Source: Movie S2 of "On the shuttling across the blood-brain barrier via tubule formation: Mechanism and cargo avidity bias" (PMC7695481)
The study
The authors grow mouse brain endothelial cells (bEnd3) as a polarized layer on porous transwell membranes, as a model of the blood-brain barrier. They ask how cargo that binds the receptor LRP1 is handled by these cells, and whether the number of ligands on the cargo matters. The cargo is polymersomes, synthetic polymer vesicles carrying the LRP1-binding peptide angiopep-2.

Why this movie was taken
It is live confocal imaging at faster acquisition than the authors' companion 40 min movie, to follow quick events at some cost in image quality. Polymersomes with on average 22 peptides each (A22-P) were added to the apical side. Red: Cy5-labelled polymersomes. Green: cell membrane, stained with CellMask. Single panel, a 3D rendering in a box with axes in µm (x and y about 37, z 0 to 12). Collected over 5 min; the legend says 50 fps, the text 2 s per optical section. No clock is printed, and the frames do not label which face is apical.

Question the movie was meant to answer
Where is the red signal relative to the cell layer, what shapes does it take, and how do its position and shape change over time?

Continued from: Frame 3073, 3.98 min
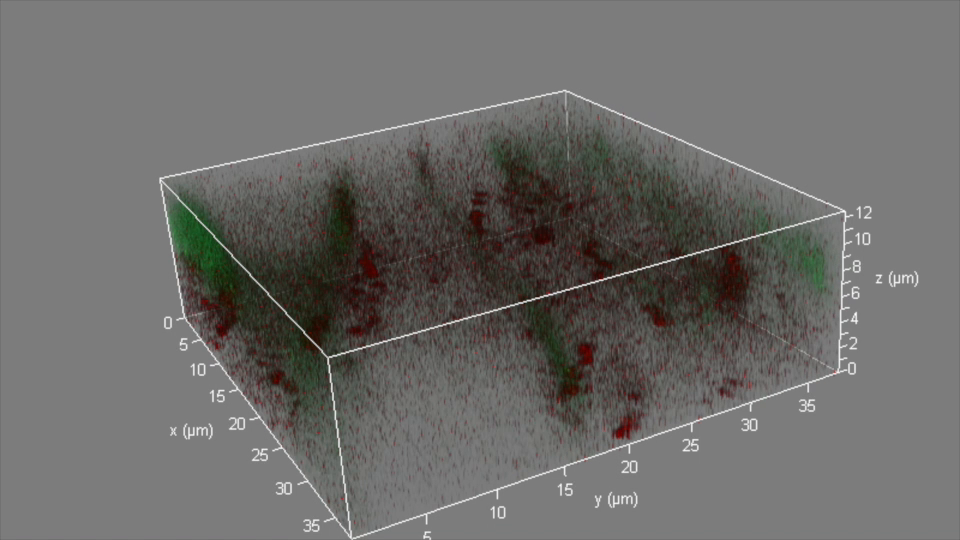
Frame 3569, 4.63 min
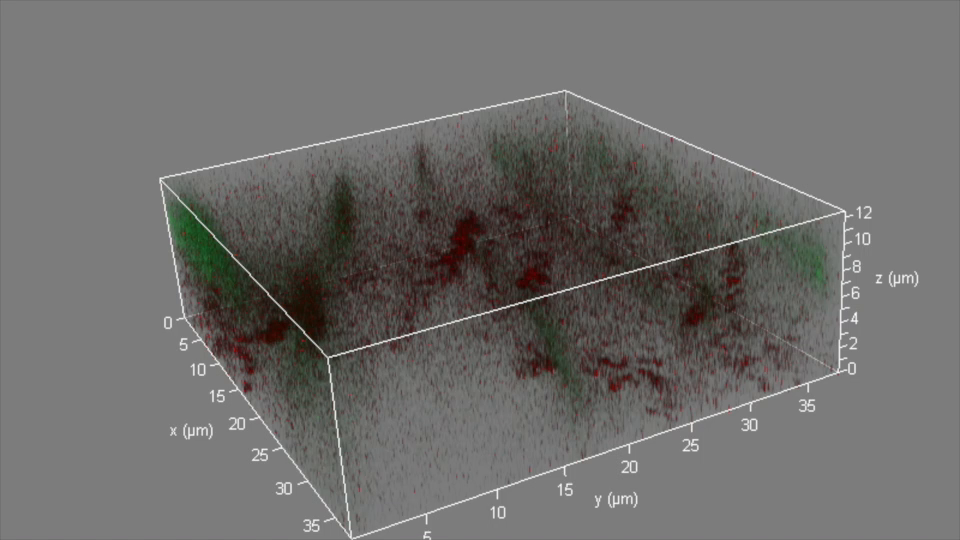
Polymersomes repeatedly build large assemblies against the central ridge, beside the nucleated cell, and these then move off into the neighbouring hollow. Since the haze cleared, total Cy5 has settled about 40% above its earlier level. Dense clusters beyond the central ridge's foot at 4.09 min shrink by 4.20. A new cluster at the foot at 4.24 min grows until, at 4.28 min, intense Cy5 follows the ridge down to the volume's floor, over 10 µm long in projection. It is the longest assembly so far, but holds that form for one time point. Cy5 stays at the foot until 4.35 min and then lies progressively farther away, ending as a column in the hollow at 4.41 min that soon breaks up. Brief adhesion to the lateral membrane, perhaps through LRP1, followed by release would look like this, but so would an aggregate sliding past.

Several curved forms stand side by side between ridges at 4.52 min, replaced now by one irregular assembly, while thin, winding segments lie beyond the central foot. Tubular carriers could look like this, but so could aggregates moving during depth scanning. Diffuse Cy5 also overlaps the base of the ridge next to the outermost one. The main ridges persist, and no crossing is resolved.

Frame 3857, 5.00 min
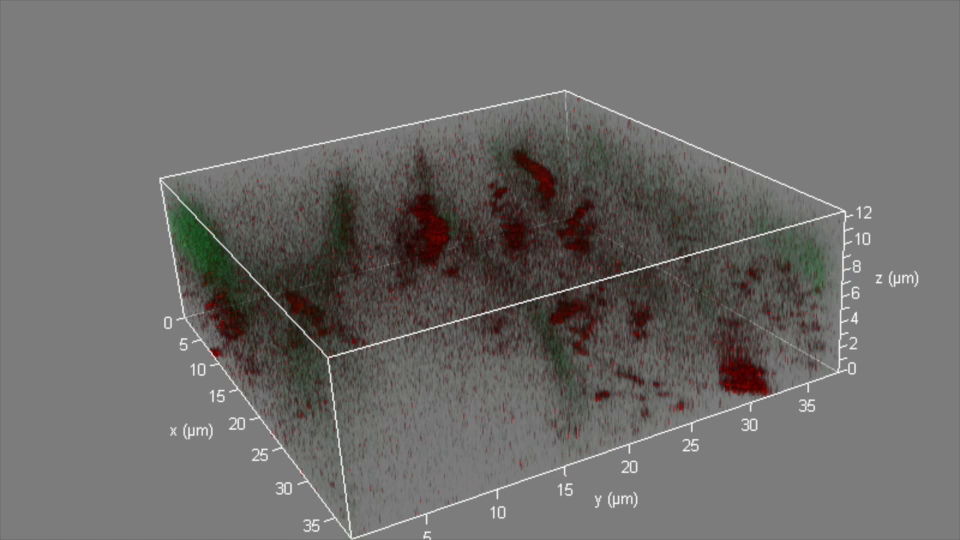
Polymersome assemblies are now numerous at the level of the endothelial sheet as well as below it, and some persist while others reorganize. Between ridges, a branched Cy5 assembly at 4.75 min becomes two joined arms at 4.81, a compact cluster at 4.88 and separate upright pieces at 4.94. From 4.96 min a rod several micrometres long lies high in the hollow beyond the central ridge; similar rods follow at the next two time points, each lying deeper into the field, and one is curved now. If they are one object, it keeps a rod shape while moving, which makes it the best tubular candidate here, though a moving aggregate would look the same.

A column beside the central ridge's foot at 4.69 min seems to drift a few micrometres away by 4.88, and an intense new cluster at that foot at 4.98 is gone now, which argues against firm LRP1 attachment there. Beneath the outermost ridge, Cy5 stays throughout, though its changing outline may mean replacement.

A small CellMask patch stays among the clusters between ridges from 4.75 to about 4.90 min, shifting a few micrometres, so stained membrane may be travelling with cargo. The main ridges persist, and the movie ends without a resolved crossing.

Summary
Brain endothelial cells seal the blood-brain barrier with tight junctions, so polymersomes normally have to pass through them. Angiopep-2 lets polymersomes bind LRP1, and in principle the cells can then carry them in vesicles or tubules. At 0 min the cells form a ridged sheet around an unstained, nucleated cell body, with only sparse Cy5 specks. From 0.2 to 1 min, small clusters come and go, mainly on the low-z side. Cy5 then rises for most of the movie: assemblies several micrometres across appear beside the central ridge from 1.52 min, a beaded chain at 2.93, and curved and S-shaped forms at sheet level at 3.36–3.58. A diffuse Cy5 haze starts at 3.77 min, peaks at 3.82 and is largely gone by 3.93. At 4.28 min Cy5 runs along the central ridge, and by 5.00 clusters and a rod occupy both the sheet and the space below. Forms last from one to about ten time points. The main ridges keep their places while CellMask fades, probably largely from bleaching.

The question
The movie answers partly. Cy5 starts as sparse specks, mostly low in the volume (0.00, 1.03 min), and later lies beside, between and overlapping membrane ridges, up to the upper sheet (2.93, 3.57, 5.00 min), but hardly at all inside the nucleated cell body. It takes the form of specks, compact clusters, chains, branched or S-shaped assemblies and rods. Some can be followed over several time points, moving a few micrometres per volume. Tubular carriers are possible, but most forms exceed the tubules, 0.5 µm wide and up to 2 µm long, described in these cells (PMC8882007), so aggregates, some drawn out by depth scanning, remain likely. Direction, continuity through the cell and release are unresolved, and with one ligand number, avidity is untested. Timing is uncertain: the companion 40 min movie appears to show the same 289 volumes, with a clock giving 8.3 s per volume instead of about 1 s, so rates here may be about eightfold too fast.

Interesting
1. Clusters populate most of the volume but avoid the unstained dome (0.00–5.00 min), where Cy5 is over tenfold rarer than in the open low-z space beyond the central ridge. The companion's DAPI puts a nucleus there, so the cell body excludes visible cargo; the clusters beside it may be in medium or in another cell. I am confident of the exclusion, not of the compartment. Test with optical sections and a fluid tracer.

2. CellMask fades faster between ridges and at the neighbouring ridge's foot (half-times 44–57 s by the labels) than along the central and outer ridges (70–108 s). Cells may internalize membrane with cargo, but bleaching plus a steep display is simpler: the companion rendering dims only about threefold, against over thirtyfold here. Confidence in a biological cause is low. Test with raw intensities and unloaded, equally illuminated controls.

3. The Cy5 haze first covers the nucleated cell body, then retreats to the middle (3.79–3.84 min), with intense clusters at the volume's edges just before and after (3.77, 3.86 min). A large aggregate passing out of focus probably explains it better than dispersed vesicles, which should not flood a nucleus. I am confident of the pulse, moderately of its cause. Test with deeper image stacks and an inert second-colour tracer.

